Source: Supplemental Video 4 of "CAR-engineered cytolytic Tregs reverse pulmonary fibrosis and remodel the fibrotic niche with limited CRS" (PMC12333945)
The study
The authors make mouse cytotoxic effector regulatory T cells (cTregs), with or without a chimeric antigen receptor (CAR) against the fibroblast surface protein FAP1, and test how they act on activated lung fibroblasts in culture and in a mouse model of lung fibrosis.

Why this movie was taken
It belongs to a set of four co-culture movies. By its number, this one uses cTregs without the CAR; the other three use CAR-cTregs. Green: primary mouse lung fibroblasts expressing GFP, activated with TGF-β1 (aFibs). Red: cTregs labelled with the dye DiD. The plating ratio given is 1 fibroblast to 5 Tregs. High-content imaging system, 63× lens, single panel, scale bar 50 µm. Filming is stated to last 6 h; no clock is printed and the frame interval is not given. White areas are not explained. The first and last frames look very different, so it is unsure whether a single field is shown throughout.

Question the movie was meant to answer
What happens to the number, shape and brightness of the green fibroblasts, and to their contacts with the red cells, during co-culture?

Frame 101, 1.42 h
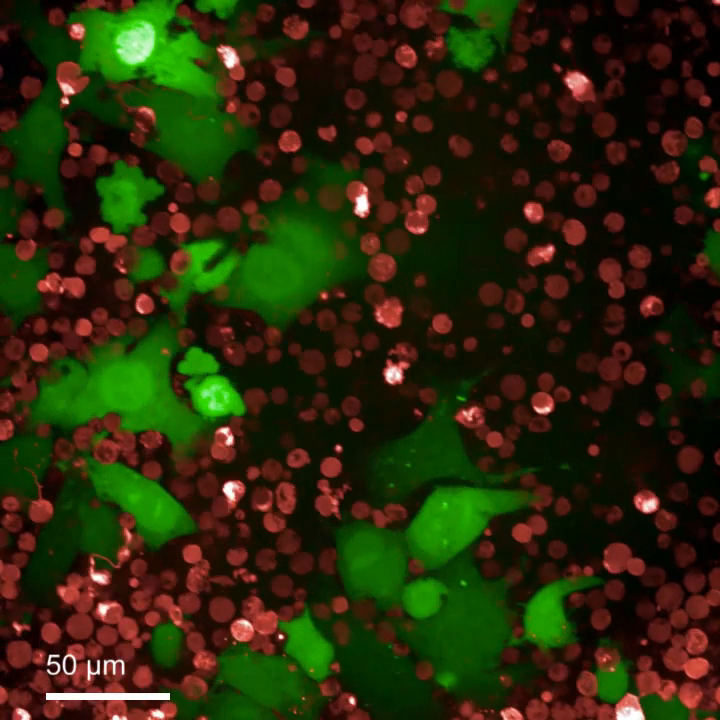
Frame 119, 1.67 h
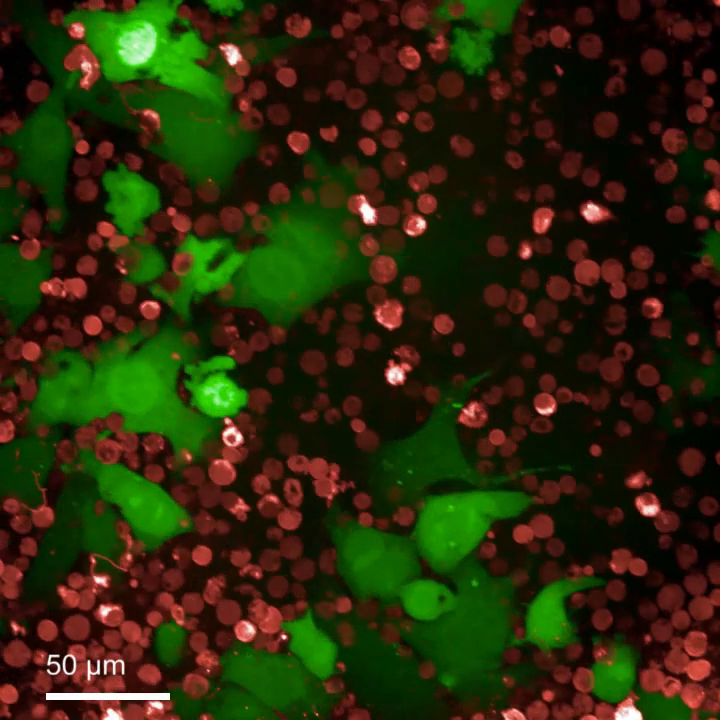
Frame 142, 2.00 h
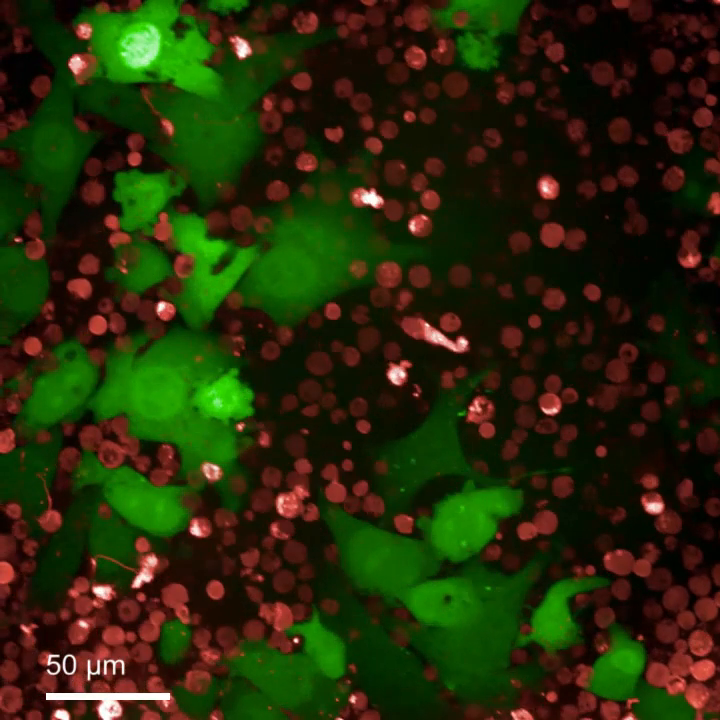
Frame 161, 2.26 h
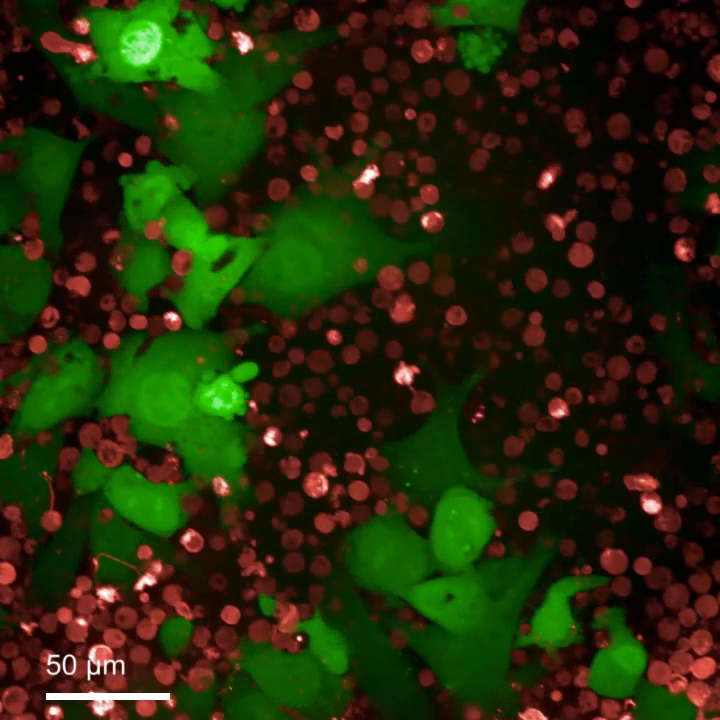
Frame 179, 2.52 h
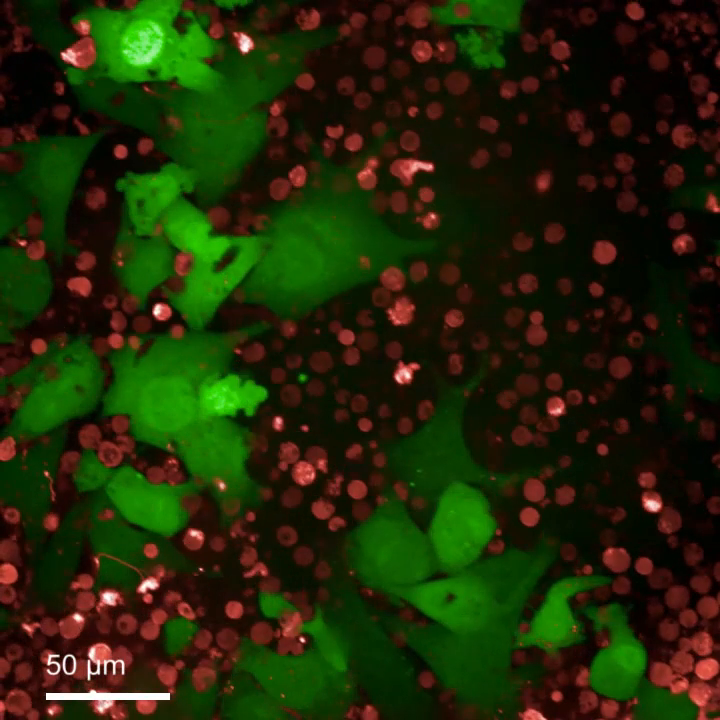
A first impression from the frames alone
Blebbing in one surviving fibroblast may recur about once an hour. Frames: ragged or blebbed outlines appear at about 2.2, 3.24-3.5, 4.27-4.44 and 5.31-5.65 h. Smoother round or oval forms lie between them (about 2.26-2.9, 3.76, 4.63-5.07, 5.82 h), and GFP is kept throughout. The tail retraction at 1.15-1.19 h falls at a similar phase, though it is a different kind of event. Sheets and notes therefore suggest four bouts roughly one hour apart. Established: actomyosin contraction can drive blebs, and cortical and adhesion feedback can oscillate. Inference: a slow contraction-relaxation cycle may let a stressed, poorly attached fibroblast postpone death. True time points are about 0.17 h apart and there is only one cell, so the regularity could be chance.

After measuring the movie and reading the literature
One rounded fibroblast blebs and smooths repeatedly
One rounded lung fibroblast repeatedly bubbled at its surface and became smooth again for about four hours without dying; its apparent size dipped about every 70 minutes, but the bubbling kept no reliable rhythm and none of 18 other fibroblasts tested showed a size rhythm.

What came out against the claim first: the blebbing keeps no reliable rhythm, and of 19 fibroblasts that could be tracked across four movies only this one shows even a rhythm of size. The tests that would show cause (depth, myosin, caspase, inhibitors, T-cell-free wells) cannot be run on these films.

What is seen. In this no-CAR Treg co-culture one spindle fibroblast rounds up, then for about four hours goes back and forth between a ragged, blebbing outline and a smooth one. The file holds 42 real time points, about 8.8 min apart if filming lasted 6 h. Blebbing is clear at t14-15, t22-25, t30-31 and t37-40; the cell is smooth at t17-20 and t32-35, and whole and GFP-positive at the end. Recurrent, reversible blebbing is confirmed. The clean split into four bouts is not: side tubes and bumps persist at t26-29.

Roughness gives inconsistent periods with weak or no significance, and free-edge roughness none (p 0.21-0.72). Area in the optical slice is more regular, dipping at t15, 24, 31 and 39 around a falling trend (690 to 270 µm2), best period 64-68 min, p <= 0.002. But it fades with a low outline level (p = 0.345), covers three and a half cycles, and was chosen after roughness failed, in a cell picked for looking rhythmic.

What causes the dips is untested. The cell may contract and relax. Or it may ride up and down through the slice: mean brightness is steady while summed GFP falls with area, and internal spots are strongest when the cell looks large. A whole-field focus shift is unlikely, since image sharpness, red-cell size, a neighbour and 18 other fibroblasts do not follow, though a local red-cell count does.

Two other fibroblasts, one at the top of this movie and one in Video 1, bleb continuously for hours, and the tracked one has no size rhythm. So long blebbing occurs with and without the CAR and is not by itself a sign of killing.

The paper uses this film as a no-killing control; Figure 3 and Figure S16 give culture-level killing and counts, near 90-100% with these cTregs, and nothing on blebbing. The nearest paper opened describes non-apoptotic blebbing of poorly attached stem cells; rounded fibroblasts are also known to contract slowly.

Judgement: ordinary dynamic blebbing recurring irregularly in one cell. An hourly oscillator is about 7% likely; 'postponed death' has no support. A one-minute z-stack of many rounded cells would decide.

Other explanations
1. Local vertical movement of the cell through the optical slice (about 25%). Untested without z data. For: area halves while mean brightness stays constant, so GFP leaves the slice; internal bright spots are strongest when area is large (rho 0.52, p = 0.004); the area rhythm depends on outline level; edge sharpness falls with roughness at two of three levels (rho -0.40, p = 0.033; -0.53, p = 0.004; third p = 0.22); the cell's x position moves with area (rho 0.56, p = 0.0015). Against: blebs and tubes are visible structures, not blur. Explains the dips, not the blebs.
2. Whole-field focus or display change (about 5%). Against: field sharpness and brightness do not follow area or roughness (all p > 0.1); red-cell size rho 0.05, p = 0.81; neighbour area rho -0.32, p = 0.15; 18 other fibroblasts lack the rhythm. For: the local red-cell count did correlate (rho -0.45, p = 0.016).
3. A true roughly 65 min mechanical oscillator (about 7%; a stronger form of the best explanation). For: area periodogram; p <= 0.002 times 19 cells is about 0.04 at the least favourable start. Against: 1 of 19 cells, about 3.5 cycles, cell picked because it looked rhythmic, area picked after roughness failed, outline-level dependence.
4. Early apoptosis or T-cell attack (about 5%). Against: repeated recovery and survival; red signal around the cell does not clearly follow area (rho 0.36, p = 0.057).

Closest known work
Nearest: PMC6414319 (opened), non-apoptotic dynamic blebbing of poorly attached human stem cells, distinct from apoptotic blebbing and stopped by laminin. Same: blebbing without death that can stop. Differs: stem cells in the first hour after plating; no repeated bouts in the passages read. LEFT AS NEW: only that one primary lung fibroblast repeats bouts over about 4 h, and a possible hour-scale area rhythm in that single cell.
PMC4275901 (opened): rounded suspended 3T3 fibroblasts make myosin II-dependent slow, irregular, sometimes periodic contractions over minutes. Differs: minutes, bead-suspended.
PMC2705188 (opened): Rho/actomyosin cortical contractions in non-adhering cells after microtubule loss, said not to be blebbing; cites Paluch 2005 and Pletjushkina 2001 (not opened).
PMC10778383 (opened): reversible drug-induced blebbing in HT1080; normal fibroblasts did not bleb.
PMC10329692 (opened; passages uninformative, rests on title and abstract): stressed neuronal cells recover from blebbing.
PMC5655817 (search abstract only): anastasis review.

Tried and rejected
Duplicate frames as the source of bouts (42 real points used). Whole-field focus and display. Rhythm of blebbing by several measures. Rhythm of internal spots: p = 0.18. Red-cell contact as trigger. Hand-placed control tracks: none rhythmic in area, but several merged neighbours or drifted; one track had a roughness p = 0.047 (Video 3, period 15.6 points, drifted). Automatic tracks: 205 seeds, 27 passed; I excluded 8 that the picture sheet shows to be arrows, scale bar or red cells, leaving 19 fibroblasts; overlap was only checked frame to frame, so some outlines may still drift, and the continuously blebbing cells did not pass. The first segmentation before t13 outlined a neighbour and t13 is partly merged, hence starts from t14. Ten literature searches found no hourly blebbing cycle.

